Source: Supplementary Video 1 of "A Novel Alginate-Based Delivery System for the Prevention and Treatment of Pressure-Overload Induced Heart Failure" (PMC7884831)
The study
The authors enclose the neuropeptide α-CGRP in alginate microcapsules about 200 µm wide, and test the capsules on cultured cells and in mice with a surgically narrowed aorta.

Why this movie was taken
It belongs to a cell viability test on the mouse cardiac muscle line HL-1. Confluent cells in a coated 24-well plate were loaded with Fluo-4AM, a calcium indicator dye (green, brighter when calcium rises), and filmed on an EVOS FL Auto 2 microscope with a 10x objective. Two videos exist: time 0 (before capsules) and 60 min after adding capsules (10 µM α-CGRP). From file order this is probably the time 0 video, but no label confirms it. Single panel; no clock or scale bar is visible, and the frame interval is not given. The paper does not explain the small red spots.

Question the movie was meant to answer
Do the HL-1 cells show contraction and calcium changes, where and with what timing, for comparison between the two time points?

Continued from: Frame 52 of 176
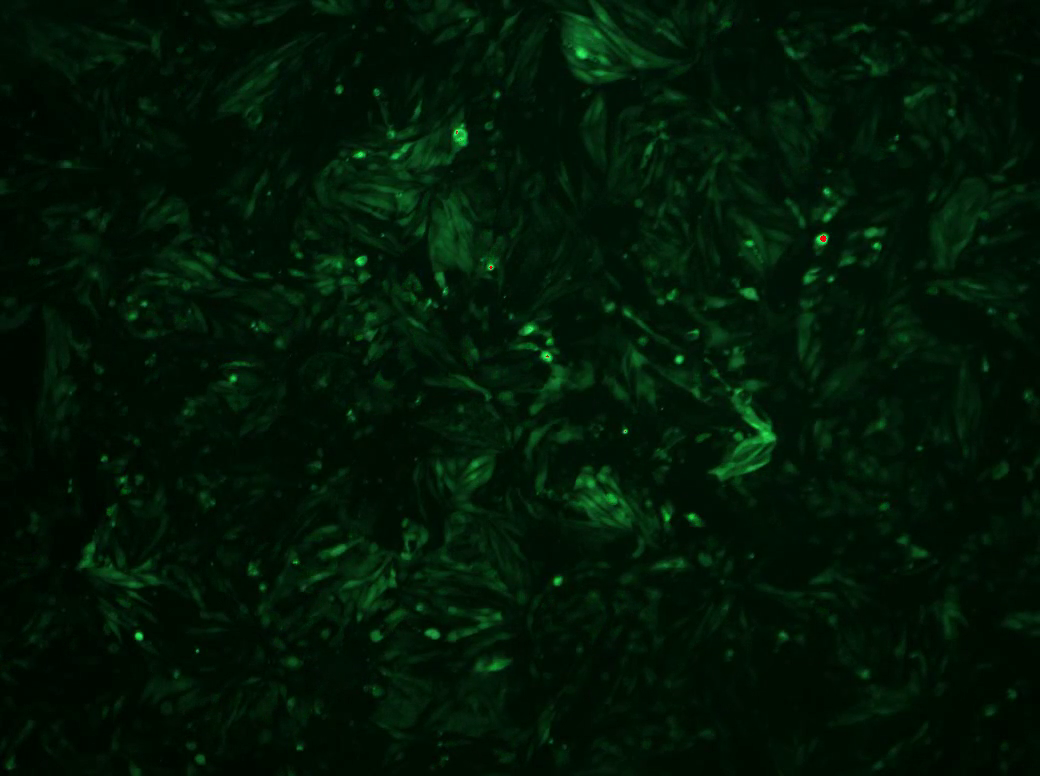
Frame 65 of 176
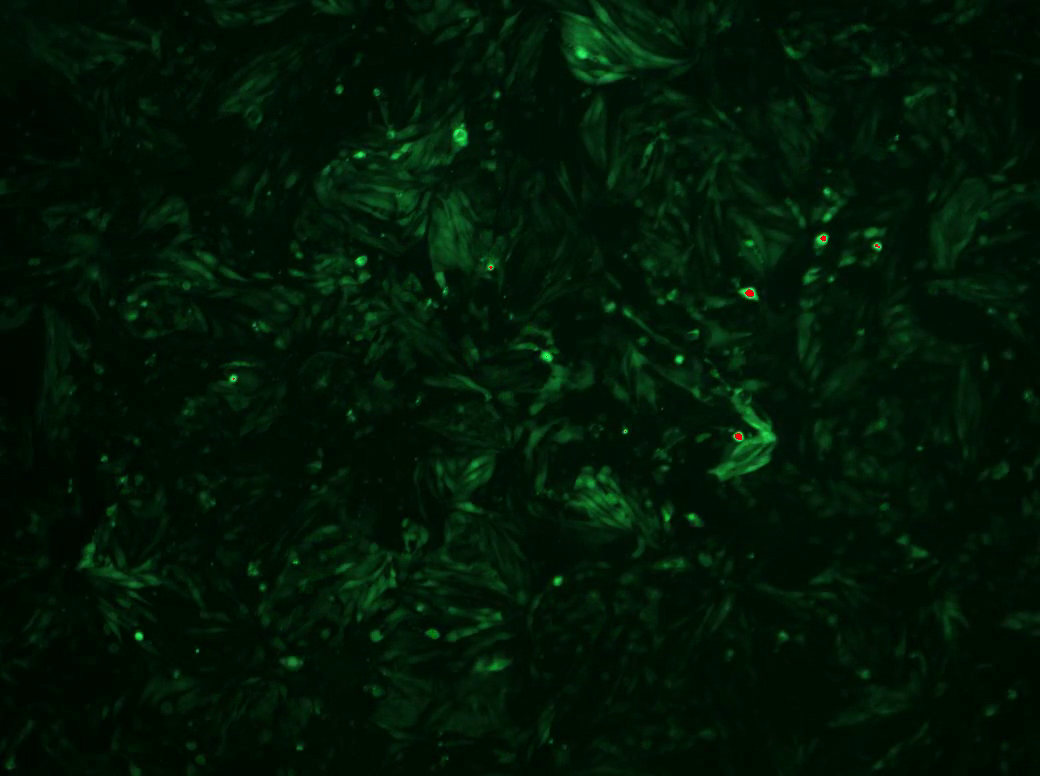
The compact HL-1 cell in the crook of the angled bundle fires again, about 47 frames after its first rise. After a slow build it jumps at frames 60 to 61, saturates, and stays high through 65. A second transient after full recovery favours spontaneous, cyclic calcium release over injury.

Another compact cell, between that bundle and the persistently saturated cell, climbs more slowly from about frame 50, crosses the limit at 59 and stays high. The two rises overlap, but cells between them do not brighten in sequence, so chance is as likely as a relay. A compact cell in the lower bundles completes a rise and fall between about frames 54 and 62, and the persistently saturated cell's companion rises again from about frame 61.

Elongated cells of the bundle pulse near frames 54, 64 and 65, so calcium cycling continues in spindle-shaped cells with different phases. The central cell of the curved row loses its core, but its signal has slipped by less than 10% since the start. That could be bleaching and does not show that it clears calcium. No bundle visibly shortens.

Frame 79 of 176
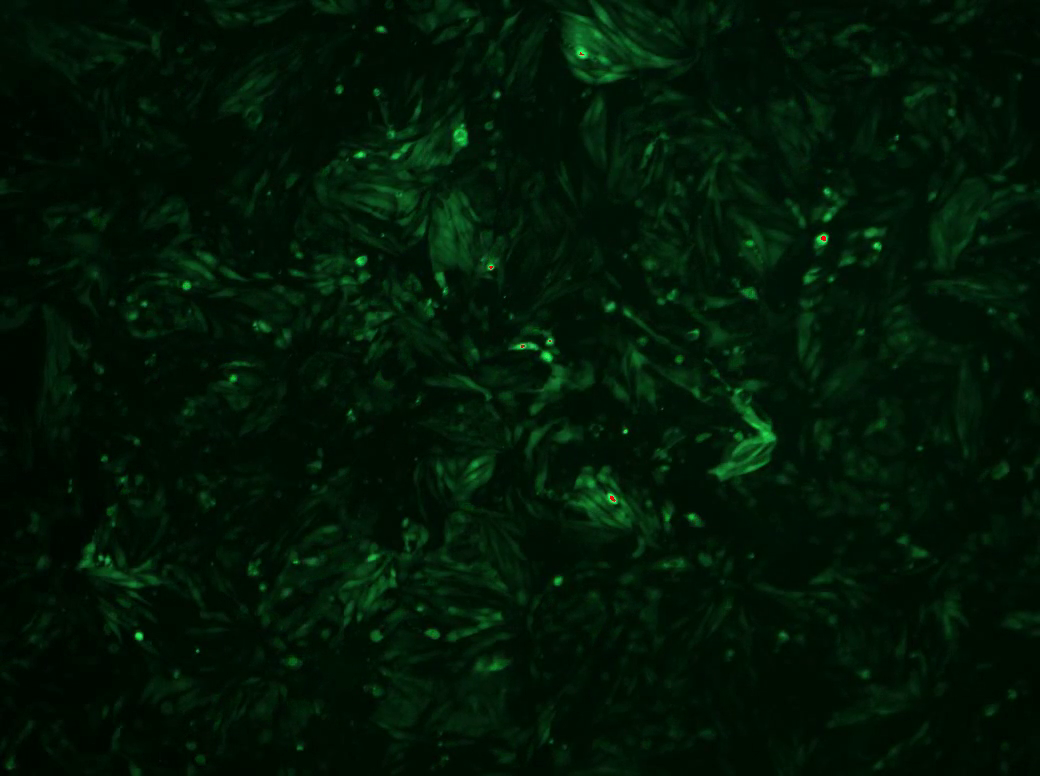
Several HL-1 cells now look like slow calcium oscillators. The compact cell in the lower central fan brightens from about frame 70 and saturates at 75, roughly 37 frames after its last rise; the cell in the crook of the angled bundle took about 47. The left-central compact cell that flashed at frame 9 flashes again at 76, some 67 frames later. Such different periods would fit each cell refilling its sarcoplasmic reticulum, or reaching membrane threshold, on its own schedule, without a shared pacemaker.

The angled-bundle cell and the compact cell beyond it fall below the limit by frames 68 to 70. The first returns to its starting level while the second stays bright longer, suggesting different clearance rates.

In the curved row, the top cell fires at frame 72, the slender cell and the small one at its end at 76 to 77, and the small neighbour at 79. The central cell shows no surge beforehand, which weakens the idea that it drives them, though they could signal to each other. Elongated bundle cells keep pulsing about every 13 frames. No bundle visibly shortens.

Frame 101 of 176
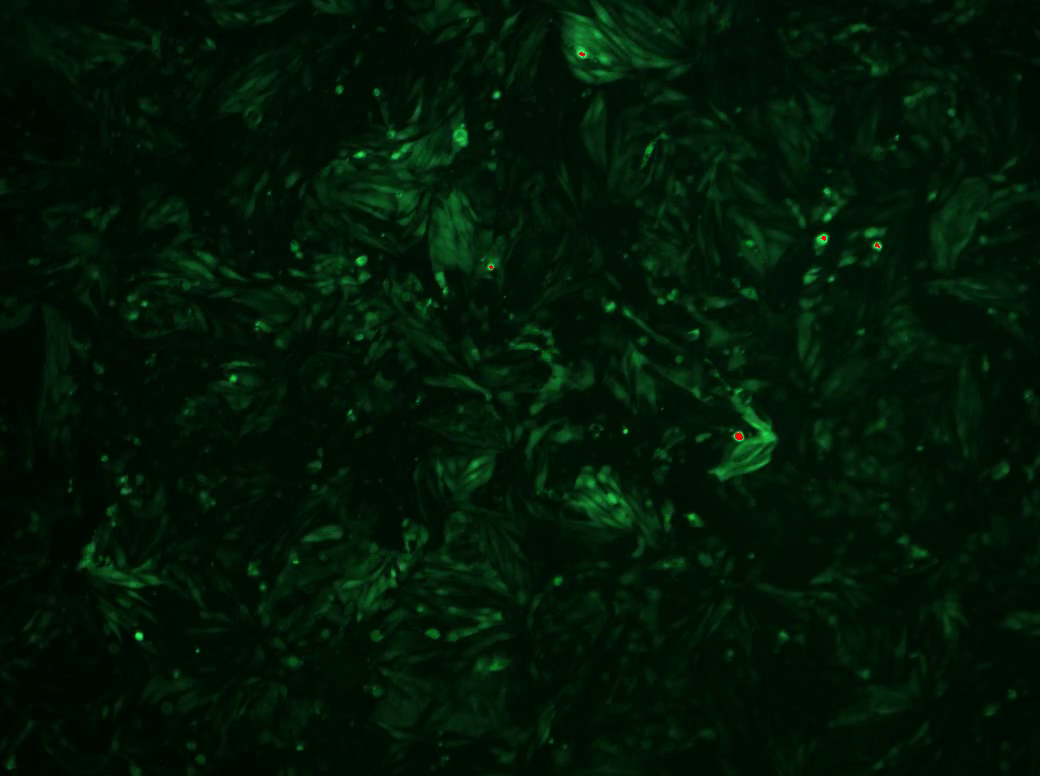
The compact HL-1 cell in the crook of the angled bundle fires a third time, strengthening the case for a slow calcium oscillator. It builds from about frame 94 and saturates at 100. Its rises, at frames 14, 61 and 100, are 47 and then 39 frames apart, so the rhythm is already shortening. Faster store refilling or greater excitability could do this.

The lower central fan cell drops below the limit by frame 81 but recovers only partly. Its signal bottoms out near frame 97 well above its two earlier low points, suggesting that calcium entry is outpacing clearance.

The central cell of the curved row does the opposite. After a long plateau it loses over half of its signal between frames 94 and 101, so it was not permanently overloaded. The bend cell of the angled bundle oscillates with shrinking swings and a rising floor, while another elongated cell beside it keeps full pulses near frames 82 and 95.

A left-central compact cell saturates at 86 and recovers by 94; a lower compact cell and a slender upper cell peak near 88 to 91. The persistently saturated cell's companion rises by 101. No bundle visibly shortens.

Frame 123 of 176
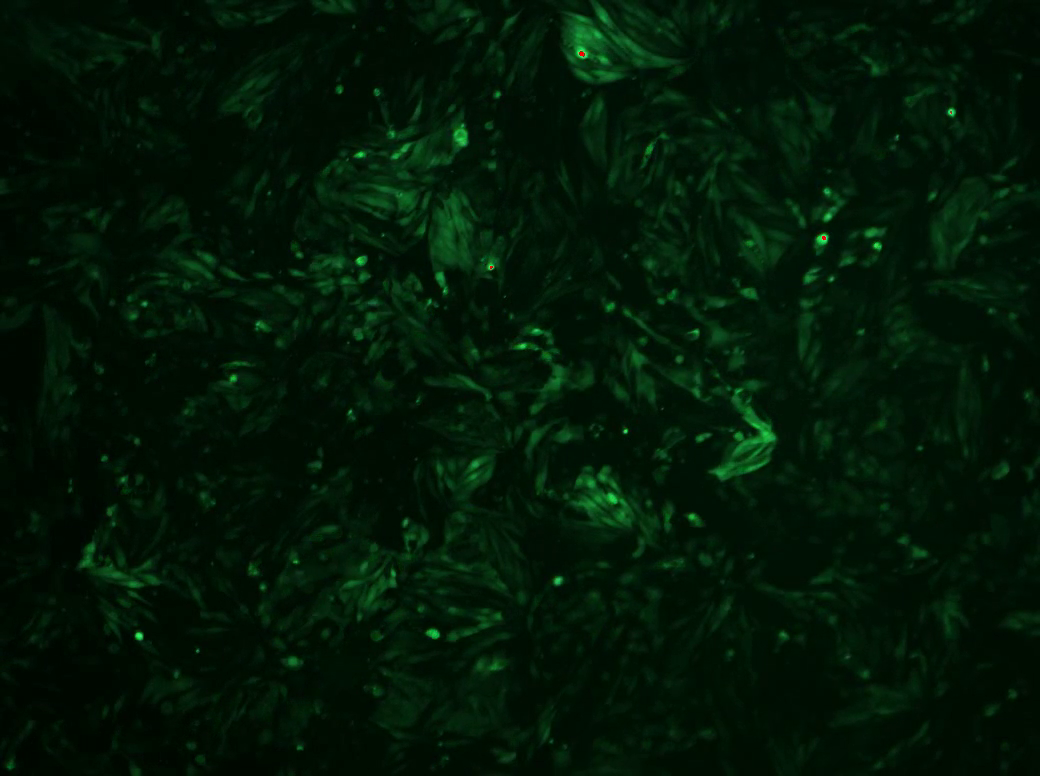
The HL-1 sheet keeps cycling calcium, and some oscillators no longer return to rest. The lower central fan cell fires again, saturating at frame 105, 30 frames after its last rise. It drops below the limit by 111 but falls only slightly by 122, with its floor now near its peak. The persistently saturated cell's companion behaves similarly: its signal dips only part of the way after frame 110. Calcium entry or release is probably outrunning clearance. The bend cell of the angled bundle has stopped pulsing and holds a raised level, while elongated neighbours still pulse near frames 107, 112 and 119. The cell in the bundle's crook recovers more fully.

In the curved row, the cell at the end of the slender one fires at 104, the small neighbour at 109, the cell touching it at 112, the slender cell at 117 and the top cell at 121. The central cell rebounds at 106 and falls again by 121. These staggered events suit weak coupling or released ATP, but not a fast conducted action potential; independent rhythms remain possible.

A lower compact cell peaks near frame 120, and a dim cell toward the sheet's edge brightens at 121 to 123. No bundle visibly shortens.

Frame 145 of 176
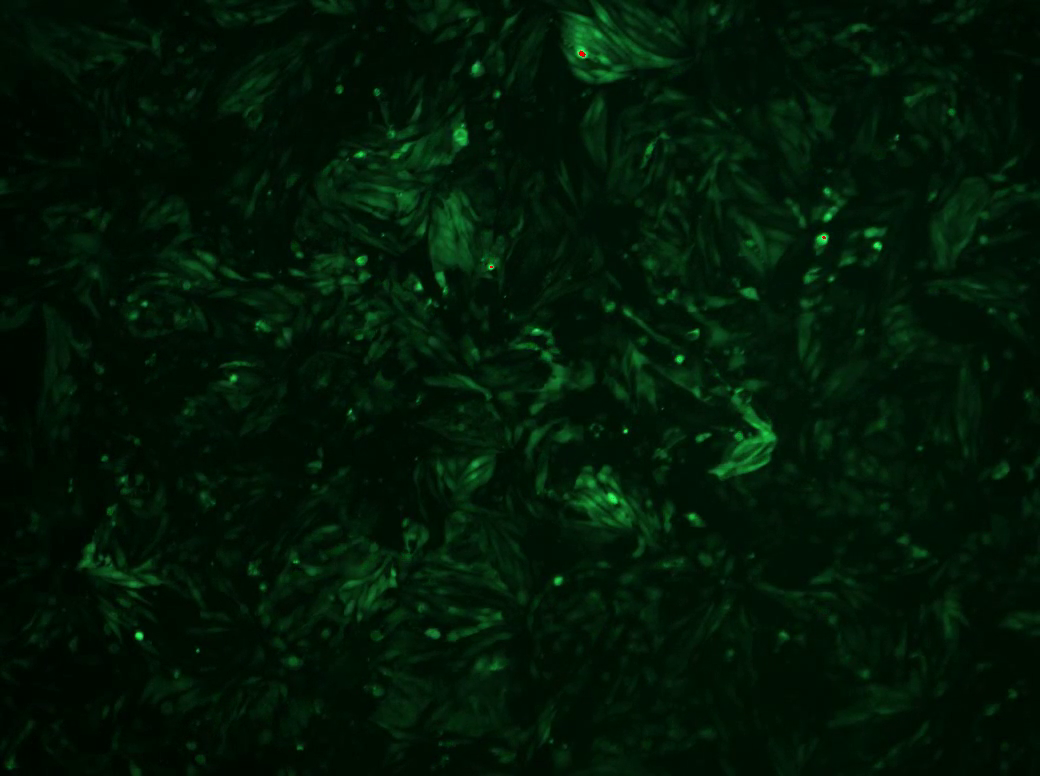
Two slow calcium oscillators in the HL-1 sheet rise almost together but end differently. The cell in the crook of the angled bundle saturates at frame 132 and recovers most of the way by 145, 32 frames after its previous rise; its gaps have shortened from 47 to 39 to 32. The lower central fan cell climbs at about 129 and then stays high, just under the limit, without recovering. Its swings have shrunk on a rising floor until they merge into a plateau. Rising calcium load or excitability could cause both changes; light stress is one possible driver. Their near coincidence is probably two drifting rhythms meeting.

The persistently saturated cell's companion rises again from about 126, also on a raised floor, and a compact cell near the bundle saturates at 134 to 141. The left-central cell flashes a third time at 141, about 65 frames after its second.

In the curved row, the upper cell fires at 131, the three small cells within 135 to 138 and the top cell at 144, while the central cell completes another swing. An elongated cell at the bundle's tip starts to pulse, near 125 and 137. No bundle visibly shortens.

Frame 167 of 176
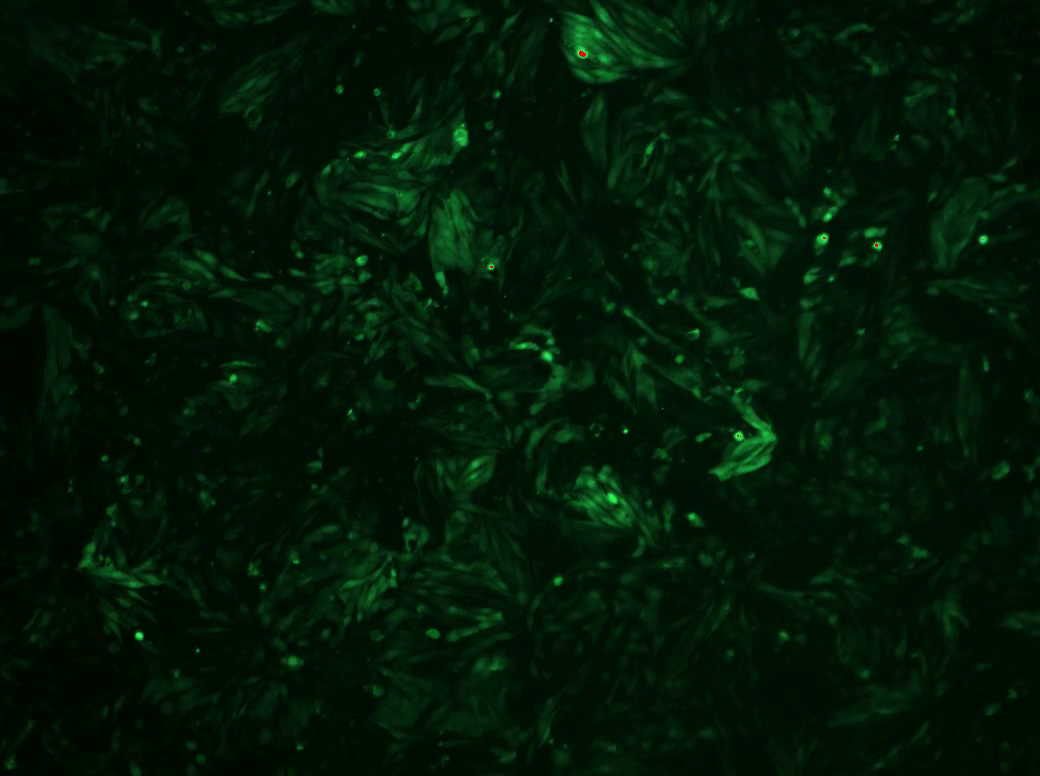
The compact HL-1 cell in the crook of the angled bundle fires on a still shorter cycle. After a slow build it saturates at frame 161 and drops below the limit by 167, about 29 frames after its last rise. Its starting level has also crept up. Quicker sarcoplasmic reticulum refilling or greater excitability could explain that; light stress remains possible. The lower central fan cell stays on its high plateau.

Two elongated cells in the bundle now peak together, within a frame or so near 154 and again near 167. Earlier they were often 5 to 11 frames apart, so their rhythms have converged. Coupling through gap junctions would do this, though two similar periods could also drift into step. They still do not visibly shorten.

In the curved row, the central cell rises at 148, fades, and rises again near 166, about every 20 frames, whereas the slender cell fires at 161 on its usual gap of over 40. Periods this different argue against one fixed relay through the whole row.

The companion of the persistently saturated cell brightens slightly and stays high, a lower compact cell peaks near 154, and a cell beyond the companion brightens from about 162.

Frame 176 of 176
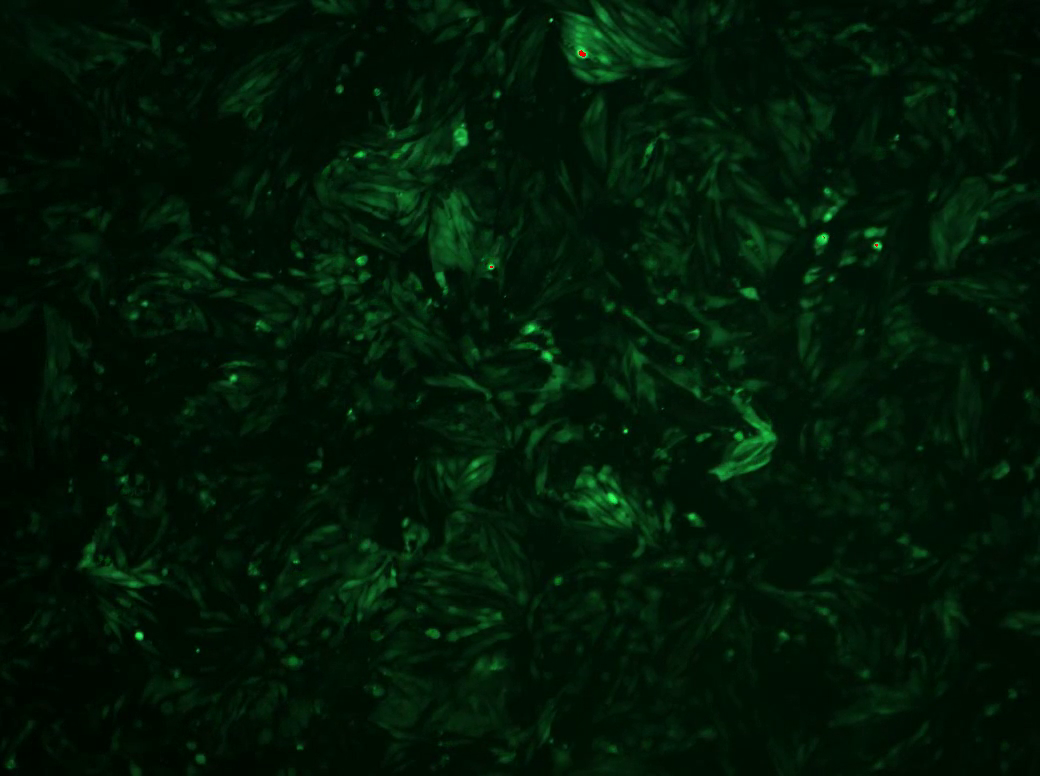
The HL-1 sheet ends with some cells still cycling calcium and others holding it high. The cell in the crook of the angled bundle fades after its fifth rise, though its floor is now about a third above its starting level. The lower central fan cell stays on its plateau, and the persistently saturated cell's companion keeps a small saturated core to the last frame, so clearance by SERCA and the sodium-calcium exchanger no longer returns every cell to rest. The cell beyond the companion dims.

In the curved row, the three small cells rise within about a frame of each other at 168 to 169, then the cell at the top of the arc at 171 and the larger upper cell at 173. The three small cells have each kept a cadence near 30 frames, and one that used to trail by eight or nine frames now fires with the others. That suits a local link among them, though independent firing is not excluded.

Across the movie, calcium activity involves both compact and elongated cells, but no bundle visibly shortens. Brief or very small movements could be missed, which limits this movie as a contraction baseline.

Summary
HL-1 cells can cycle calcium through membrane entry and sarcoplasmic reticulum release, then clear it by SERCA and the sodium-calcium exchanger. In a well-coupled sheet, gap junctions would synchronise those cycles into a beat. Here Fluo-4 shows many oscillators with different periods. The compact cell in the crook of the angled bundle rises at frames 14, 61, 100, 132 and 161; the lower central fan cell at 38, 75, 105 and about 129; a left-central cell at 9, 76 and 141. Elongated cells cycle too: in the angled bundle they pulse every 12 to 19 frames, with smaller amplitude. Such diversity fits the known functional heterogeneity of the parent HL-1 line (PMC3938655).

The sheet dims by about 18% over the first 55 frames, unevenly, then partly recovers, so bleaching alone cannot explain it; many cells probably started with raised calcium. Several oscillators then fail to return to rest: the fan cell, the saturated cell's companion and the cell at the bundle's bend swing less and less around a rising floor until they hold a plateau. The persistently saturated cell dims by only about 10%, so losing its core says little about recovery.

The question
Partly answered. Calcium changes are clear, widespread and mostly unsynchronised, in compact and elongated cells, with rises over one to several frames and usually slower falls. No contraction was found: the steady limb of the angled bundle stays in place through ten successive calcium peaks of its elongated neighbour. Smaller shortening, or movement between frames, could still escape. Without a frame interval, periods cannot become seconds. The study's other video shows the same field, with fewer and weaker oscillations; the crook, fan and companion cells are steadily bright there. That fits it being the later recording, but the order is not labelled, and time, light and capsules cannot be separated.

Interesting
1. Some oscillators speed up, and some then lock high. The crook cell's intervals shorten 47, 39, 32, 29 frames as its floor rises; the fan cell's shorten 37, 30, about 25 before its plateau. Progressive calcium loading or greater excitability could do both, perhaps from light stress. Confident of the pattern, unsure of its cause. Vary light dose with timed frames and no capsules, then test caffeine, ryanodine and L-type channel block.

2. Coupling looks local. Three small cells in the curved row share a cadence near 30 frames and end within a frame of each other, and two elongated bundle cells converge to peak together near frames 154 and 167. Other touching cells in the row keep periods near 21, 26 and 43 frames, which argues against one relay. Low to moderate confidence; with so few cycles, chance is not excluded. Record longer, then apply carbenoxolone, apyrase or P2-receptor blockers.

3. One cell goes the other way: the central cell of the curved row holds a plateau until about frame 94, then swings every 20 to 23 frames. Plateau and oscillation may therefore be two interchangeable states of one calcium system. Moderately sure. Use ratiometric Fura-2 with a dead-cell dye to compare true levels.

